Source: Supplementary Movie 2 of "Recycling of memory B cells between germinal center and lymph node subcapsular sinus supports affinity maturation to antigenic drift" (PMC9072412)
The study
The authors immunise mice in the foot or hock with a model antigen (NP-CGG in alum) and follow where B cells that emerge from germinal centres (GC) go in the draining lymph node, and what guides them.

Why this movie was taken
It follows individual B cells by intravital multiphoton microscopy in the surgically exposed popliteal lymph node of anaesthetised Cγ1Cre mTmG mice (ACKR4 +/+), 8 days after immunisation. The file opens with a title card and combines recordings from three lymph nodes. Green: eGFP, switched on in B cells after T cell-dependent activation (labelled mBC). Red: mTomato, stroma. Blue: injected CD169 antibody, macrophages of the subcapsular sinus (SCS). Grey: collagen (second harmonic). Lines are manually drawn cell tracks, coloured by displacement in X; in the last recording a key marks cyan as towards the GC (left) and magenta as towards the SCS (right). One Z stack every 30-40 s; a clock is printed, and it may restart between recordings. Scale bar 50 µm in the last recording.

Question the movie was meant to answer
How do individual eGFP+ B cells move in the region between the GC and the SCS, and in which directions?

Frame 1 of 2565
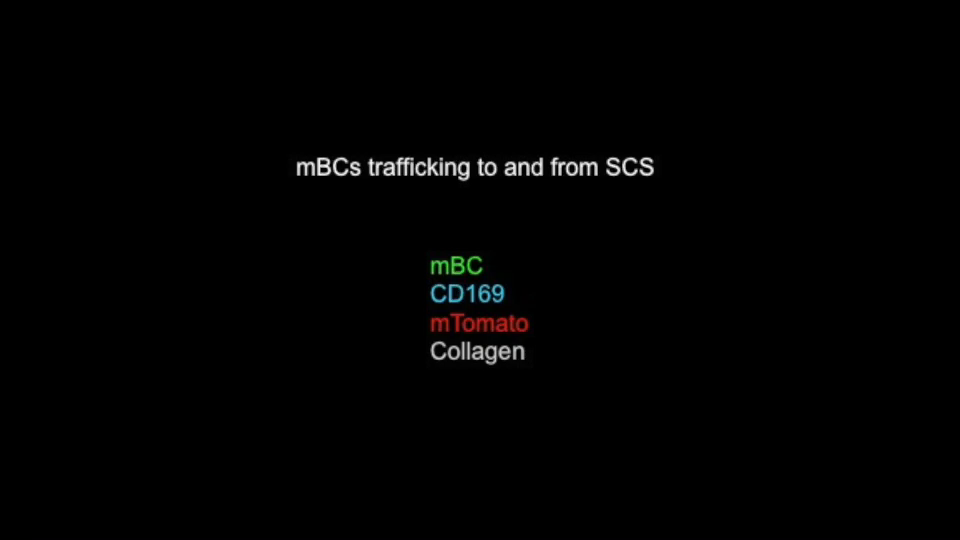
The system is the outer edge of a draining lymph node eight days after immunisation, when B cells activated with T cell help have normally formed germinal centres, where they proliferate, mutate their receptors and compete for antigen and help. From other work, some leave as memory B cells or plasma cells. Between the germinal centre and the capsule lies the follicle, and beneath the capsule the subcapsular sinus, where lymph arrives and CD169+ macrophages capture antigen and display it to B cells. Migrating B cells crawl along the stromal network, steered by chemokines and lipid cues such as CXCL13 and oxysterols; ACKR4, intact here, scavenges CCL19 and CCL21 and so can shape such gradients.

In these mice, Cγ1-driven Cre switches cells from mTomato to eGFP, a lasting record of activation. It does not by itself separate memory B cells from germinal centre B cells or plasmablasts, so "mBC" is partly an inference from position and behaviour. CD169 and collagen mark the sinus and capsule against which direction can be judged.

No tissue is visible yet: this title card lists only the markers and announces traffic "to and from SCS", a two-way movement that the cell tracks must still demonstrate.

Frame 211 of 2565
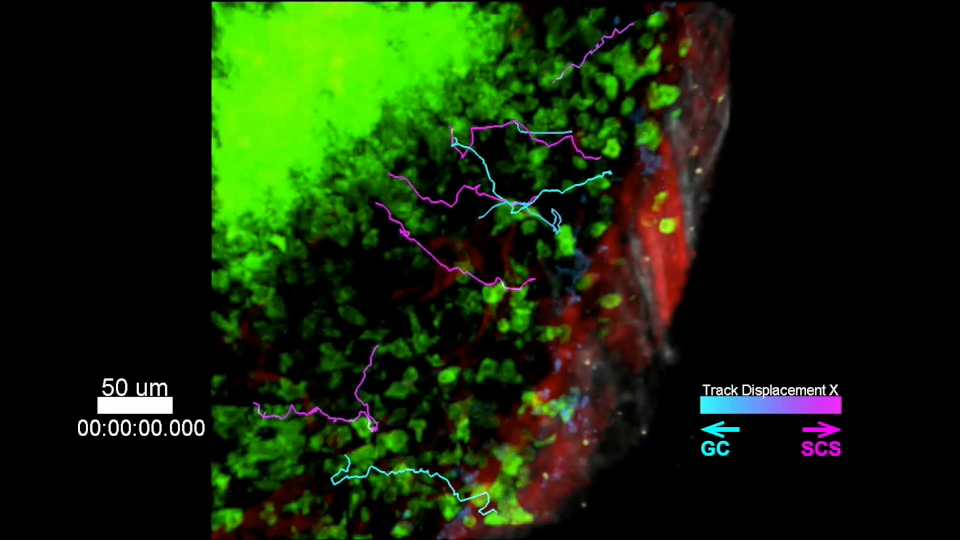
The activated B cells occupy a continuous span from the germinal centre to the subcapsular sinus. They form a saturated, densely packed mass in the germinal centre, then separate into individual cells across the follicle rim, and some lie among the CD169+ macrophages under the collagen capsule. The gap is only about 100-150 µm, a distance crawling B cells can cover within tens of minutes in other intravital work, so direct exchange is plausible.

No movement has been seen yet: the overview is static, and the enlarged view starts at clock zero. The tracks summarise whole journeys. By the colour key, some cells go outward to the sinus and others back toward the germinal centre, with bends and small loops, as expected of amoeboid cells turning while loosely biased by guidance cues. Opposite tracks cross in one zone, so one shared gradient probably does not drive every cell; receptor levels may differ. The tracks are hand-picked, so their numbers do not measure the balance of traffic, and projected depth can place cells falsely inside the sinus.

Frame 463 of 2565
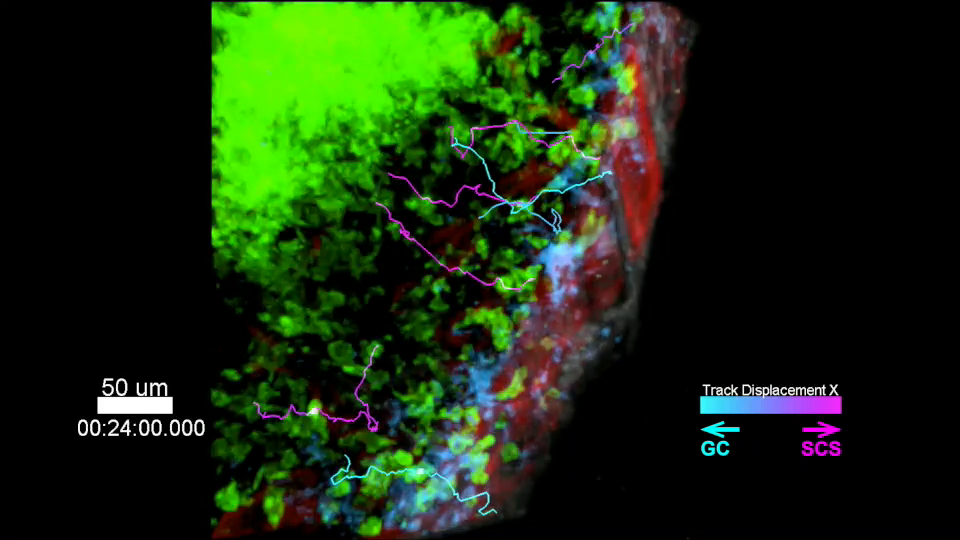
The activated B cells now demonstrate the two-way movement that the tracks only summarised. One marked cell leaves the CD169+ macrophage zone after about 10 min and crawls some 45 µm along its germinal centre-directed track by 24 min. Over the same period another covers about 40 µm toward the sinus, slowing near the end. Both average roughly 3-4 µm/min, so crossing the gap would take about 30-50 min if sustained. A third is already beside a macrophage in the first minutes and loops there within about 15 µm until about 17 min, ending almost where it began, then moves some 30 µm inward by 24 min. It may be sampling antigen or losing and regaining direction; no exchange of antigen is visible.

Bends, pauses and elongated shapes fit active amoeboid crawling with weak directional bias, probably from differing responsiveness to local cues. The brightest macrophage cluster barely moves after 10 min, so drift does not explain these journeys. The stronger CD169 signal and shifted capsule probably reflect a change in imaged depth, not macrophage recruitment.

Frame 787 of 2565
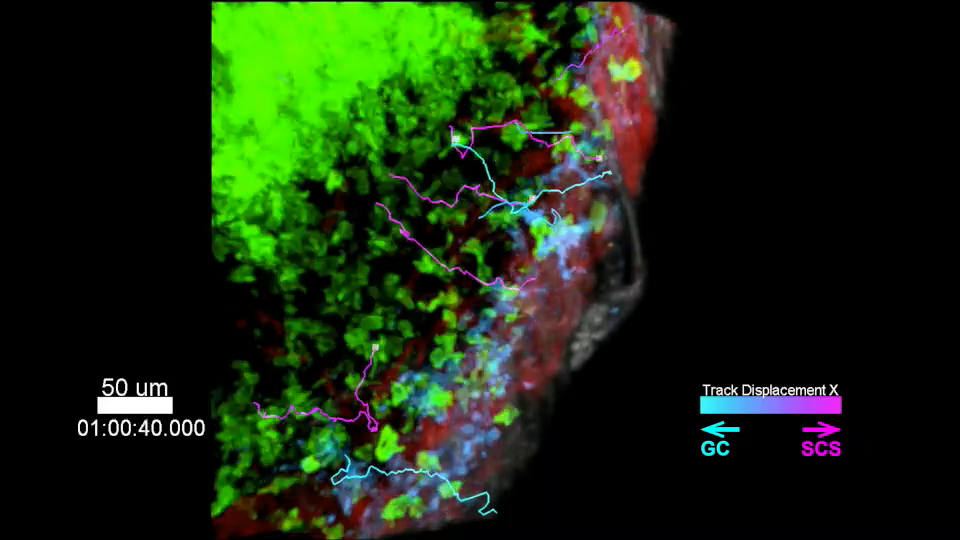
The activated B cells now make nearly complete crossings of the follicle rim in both directions, sharing one corridor at the same time. One leaves the macrophage border at about 27 min and crawls inward about 110 µm by 61 min, stopping short of the dense germinal centre mass. Outward, one cell covers about 115 µm between 25 and 53 min, and another searches near the germinal centre side until about 43 min, then crosses some 90 µm to the CD169+ macrophages by 61 min. At 50-51 min the inward cell passes within about 10 µm of a third outward cell. Most average 3-5 µm/min, and a further cell makes a 40 µm inward run at about 7 µm/min from 35 to 41 min, so outward and inward cells probably use similar crawling machinery and differ in steering, perhaps through receptor level or sensitivity.

Contact with the sinus border may reset direction: a slower outward cell stalls beside CD169+ processes from about 40 to 48 min, then moves about 50 µm at 4-5 µm/min, mostly parallel to the border but drawing away from the nearest macrophages. Its track is still coloured as SCS-directed, because the key gives only net X displacement and can hide such turns.

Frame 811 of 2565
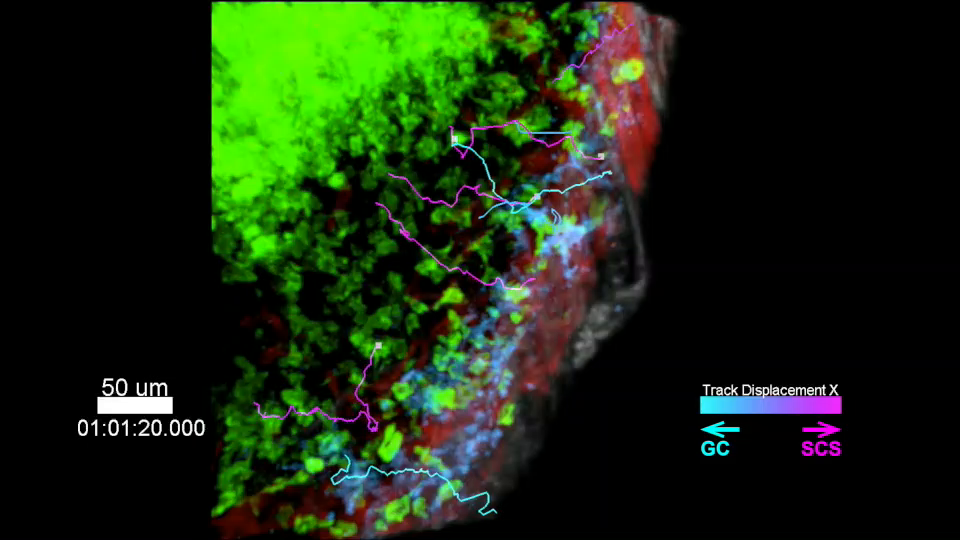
The activated B cells take a single 40-second step here, too short for a new crossing, but it shows how quickly they remodel to crawl. Near the CD169+ macrophages, one unmarked cell changes from a stretched form to a compact body with a thin process pointing back toward the follicle. Just beside it, another draws out into a branched shape. Such turnover probably reflects actin-driven protrusion at the front and myosin contraction at the rear, though some of it could come from overlapping cells in the projected stack.

The marked cell that left the sinus border advances only about 2 µm on its way from the nearest macrophages, in keeping with earlier speeds. The inward cell near the germinal centre hardly moves, so it has not yet visibly joined the dense mass. The germinal centre, macrophages and capsule keep their arrangement, and this interval adds no evidence about the balance of traffic.

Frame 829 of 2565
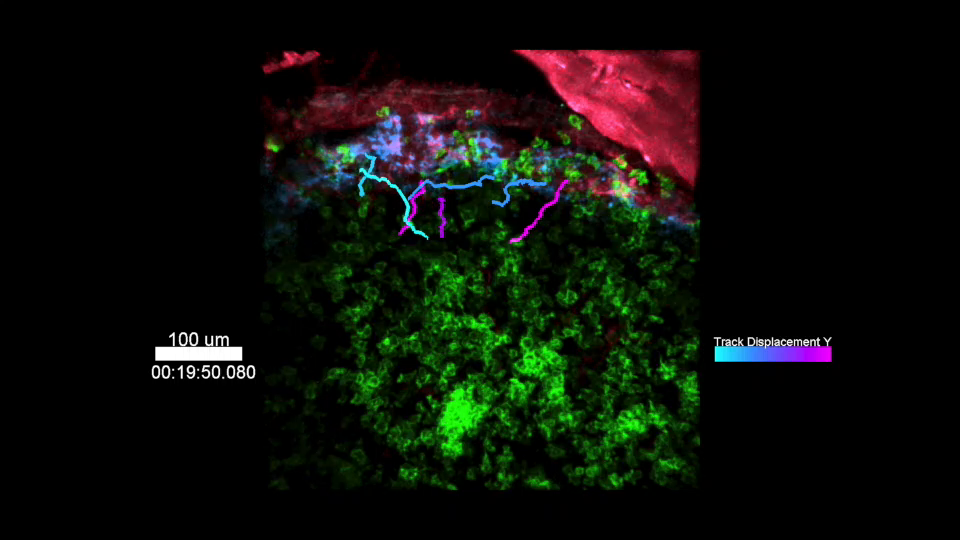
The system is now seen in a different recording, probably a second lymph node, so the changed layout is not something the cells did. The same zones recur: activated B cells fill the deeper follicle, including a brighter, tightly packed cluster, while others lie among the CD169+ macrophages beneath the capsule. Their eGFP outlines appear as rings because mTmG puts the reporter in the membrane. Between them lies a sparser rim about 60 µm wide, even narrower than before, so exchange would need only a short crawl.

The tracks suggest the behaviour is not peculiar to one node. Several run between the deeper follicle and the macrophage zone, one bending at the sinus border, while another extends about 100 µm along that border. Such lateral movement could be a patrol of the antigen-bearing surface, or weak radial guidance. The key gives Y displacement without anatomical labels, and this single time point shows no movement, so directions must await later frames.

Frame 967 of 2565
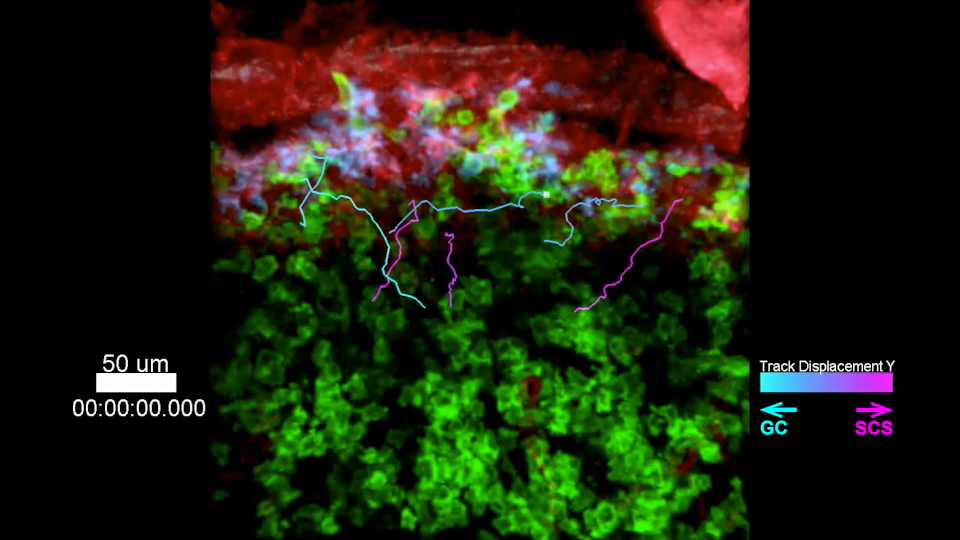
The activated B cells have not moved forward in time: the view returns to clock zero in the same node, about 20 min before the overview, so the differences are not responses of the tissue. What is new is the anatomy. The authors place the germinal centre within the broad B cell mass, so it is probably not just the brighter cluster, and they outline a subcapsular sinus holding CD169+ macrophages and many activated B cells, one of them stretched out near the capsule. Projected depth still prevents certainty that these cells lie in the lumen.

The key now makes directions readable. Three tracked cells have net displacement toward the sinus, one over about 100 µm; another goes a similar distance toward the germinal centre. The cell that runs along the border is marked at its sinus-side end at clock zero, so it probably skirts the sinus floor before turning slightly inward. That would fit surveying antigen on macrophages or weak radial guidance; its movement is not yet shown.

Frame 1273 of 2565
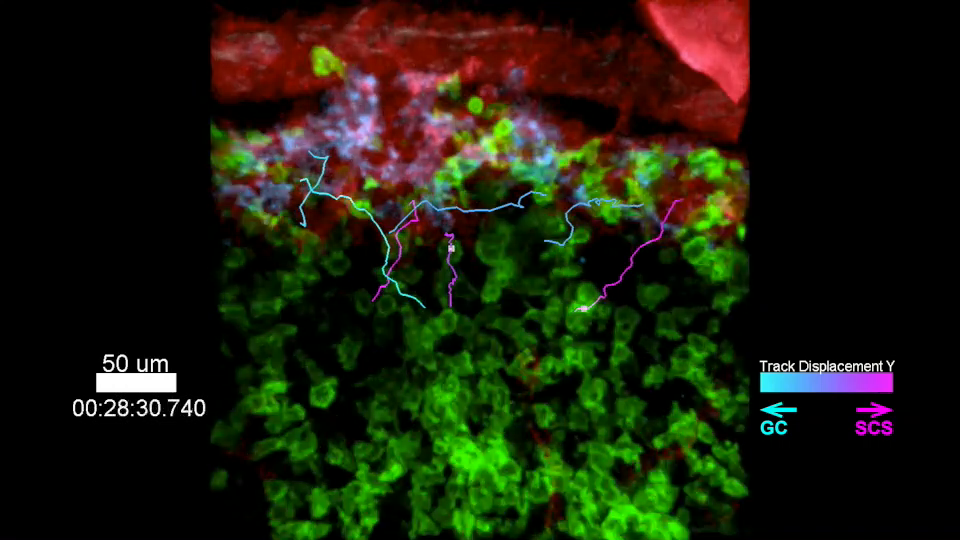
The activated B cells now use the rim in three ways within half an hour. One runs along the underside of the CD169+ layer for about 75-80 µm in 13 min, or roughly 6 µm/min, confirming that this track begins at the sinus side. It then turns inward and covers about 30 µm more by 16 min, somewhat faster. The long run suggests it follows a surface or stromal scaffold, perhaps surveying antigen, before regaining an inward bias, though no macrophage contact or antigen uptake is resolved.

A second cell crosses the rim inward: from the CD169+ layer at about 2.5 min it crawls some 110 µm, at about 5 µm/min, to the margin of the deeper B cell mass by 26 min. A third starts outward at about 2 µm/min, then quickens to about 3.5 after 23 min; a fourth is just setting out from the deep side. This again argues for cell-specific steering.

Beyond the macrophages, a few unmarked cells appear near the capsule in changing places from about 17 min; most are gone by 28 min but one remains. They may be moving within the sinus, though depth remains ambiguous. The looser deep mass may reflect focal drift rather than dispersal.

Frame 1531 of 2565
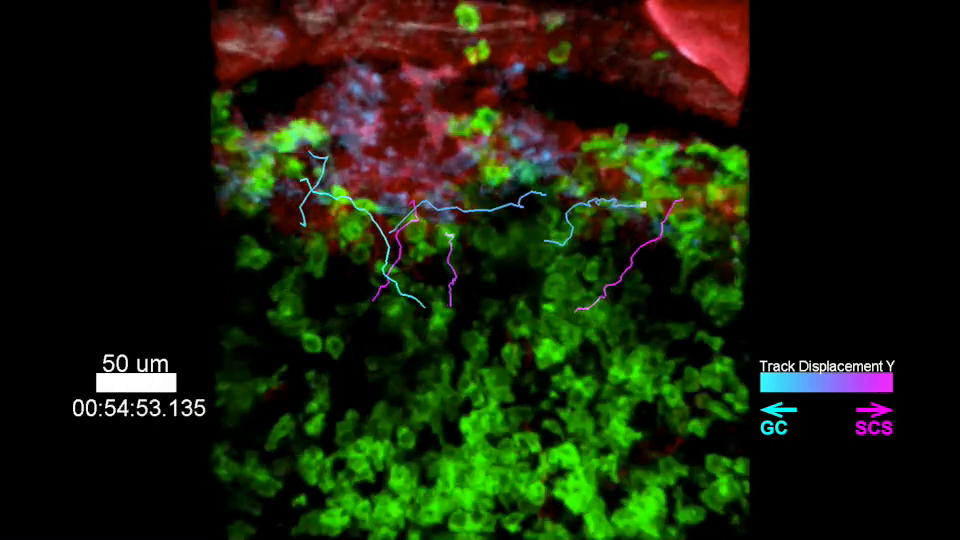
The activated B cells keep crossing the rim both ways, and now show that reaching the sinus border can mean either arrival or a long halt. The cell that was just setting out from the deep side crawls about 75 µm to the CD169+ border between 28 and 42 min, averaging about 5.5 µm/min and fastest near the end. The slow outward cell, which had just sped up, moves under 10 µm and stays just beneath the macrophages until at least 50 min. It has perhaps lost sensitivity to the outward cue or become held by local adhesion. Meanwhile, from 38 to 46 min, a third cell travels about 40 µm through the macrophage zone toward the follicle.

Rounded cells repeatedly appear along the capsule from 42 min, in changing places. Crawling or lymph-borne movement in the sinus could explain this, but neither is traced and depth remains uncertain. The deep mass looks compact again, which weakens any reading of dispersal.

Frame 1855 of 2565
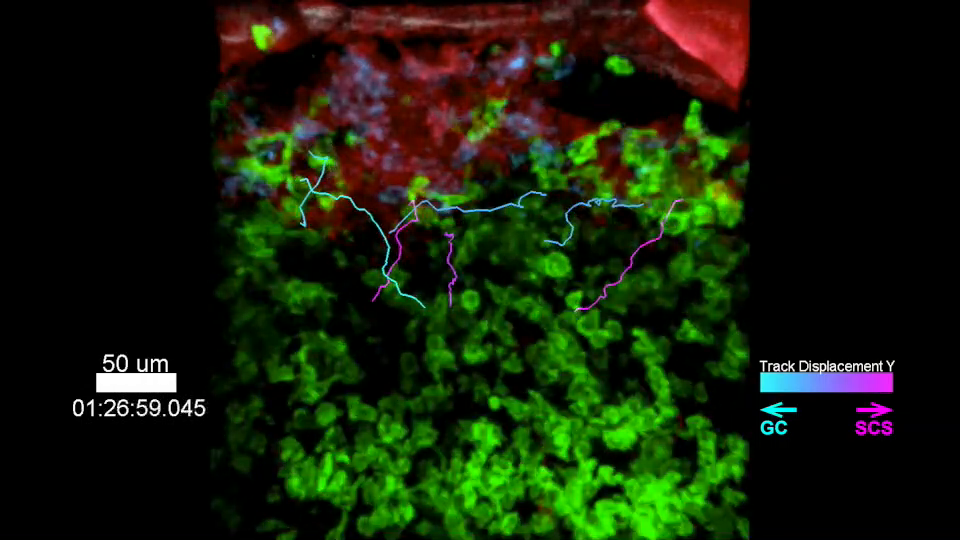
The activated B cells continue two-way traffic, and a second border-skirting cell turns into inward migration. It moves about 35-40 µm along the underside of the CD169+ layer from 55 to 66 min, at roughly 3 µm/min. It then turns into the follicle and ends about 35 µm away by 74 min, crawling nearer 5-6 µm/min. The faster second phase suggests it released a surface it was following, or regained sensitivity to an inward cue; sampling of macrophage-held antigen beforehand is possible but unseen. Meanwhile, from 61 to 71 min, another cell crosses about 70 µm outward from the deep side to the CD169+ border at nearly 7 µm/min, again favouring cell-specific steering.

The stalled cell is still there at 55 min, but its marking then ends, so its fate is unknown. No marked journey is evident after 74 min. Unmarked cells keep appearing in changing places near the capsule, and the rim looks more populated by 87 min. With CD169 signal and stroma dimmer, shifting depth could explain this as readily as new arrivals.

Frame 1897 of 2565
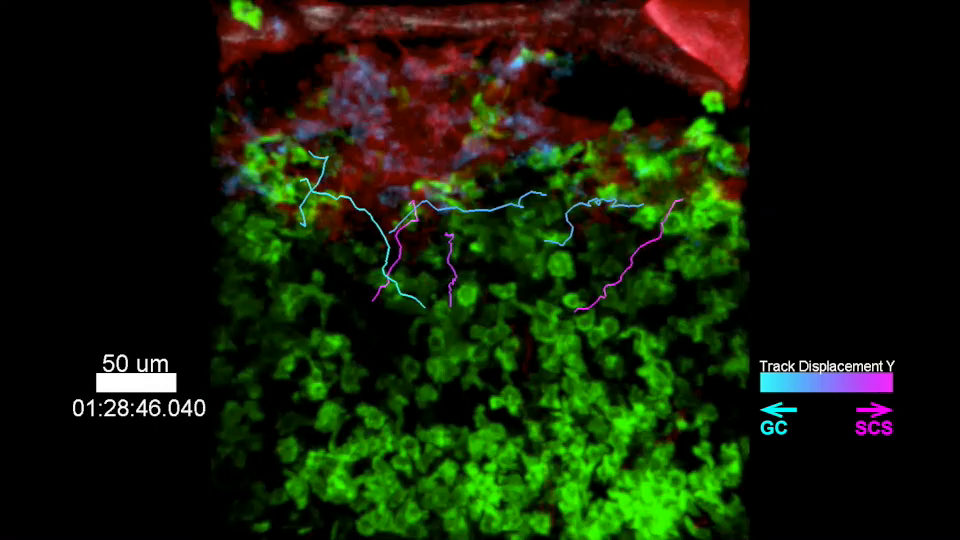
The activated B cells near the sinus keep shifting place over less than two minutes, while the follicle rim and deep mass gain no new marked journey. At the edge of the unlabelled space beneath the capsule, one cell changes from a stretched form to a compact, rounded body about 10-15 µm farther out. That could be a crawling cell pulling up its rear, perhaps entering the sinus lumen, but no barrier crossing is resolved. Another rounded cell along the capsule lies about 15-20 µm from its earlier place. If it is the same cell, it averaged about 10 µm/min, faster than the marked crawlers, so lymph flow may have helped. Two other cells beside the capsule disappear, perhaps by moving out of the imaged depth.

In the follicle, a thin mTomato+ strand becomes visible and the deep mass brightens, more likely a small depth shift than new stroma or B cell accumulation. The clock then holds at 1:28:46, so the later stillness is not arrested migration.

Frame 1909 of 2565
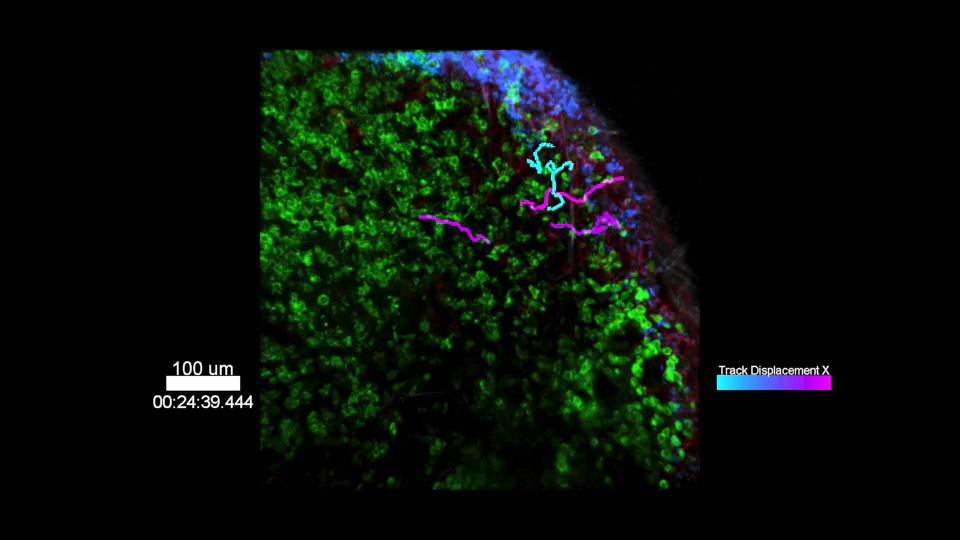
The system is now a third recording, probably another lymph node, so the new layout is not a response of the tissue. Activated B cells again extend from the deep follicle to the CD169+ macrophages, here along a curved capsule. Toward one side they crowd in rings around unlabelled spaces about 40 µm wide just inside the macrophage layer. These could be sinus or vessel lumens, but nothing marks their lining.

The tracks place traffic over a longer distance. By the X key, three cells have net displacement toward the sinus side, one over roughly 140 µm; at least two go inward. One outward track lies wholly in the deep follicle, ending roughly 140 µm from the macrophages, so an outward bias might act well before the border, though a random walk could also give it. Another track tangles at its sinus end, consistent with the halts and searching seen earlier. The clock is held at about 25 min, so no movement is shown yet.

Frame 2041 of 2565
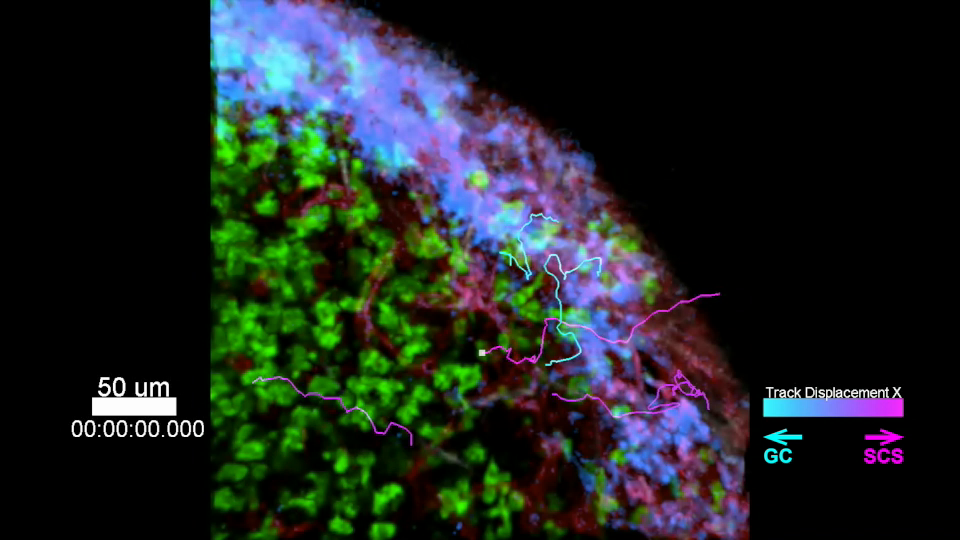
The activated B cells have not moved forward in time: the clock is back at zero, about 25 min before the overview of this node, so the thicker-looking CD169+ layer and blurrier cells are not a response and probably reflect a different imaged depth. The new information is anatomical. The authors place the germinal centre in the deep B cell mass and the sinus along the capsule, with a B cell-poor rim between them crossed by branching mTomato+ stroma. Such networks can guide crawling lymphocytes, but no cell is seen following one here.

One marked cell sits where the dense mass gives way to this rim, at the inner end of the longest outward track, so its roughly 145 µm journey probably starts there and crosses the macrophage layer. The inward tracks lie mainly along the inner border of that layer. The deep outward track ends about 90-110 µm from CD169+ signal at this depth, so it stays well short of the border and cannot by itself tell long-range bias from a random walk.

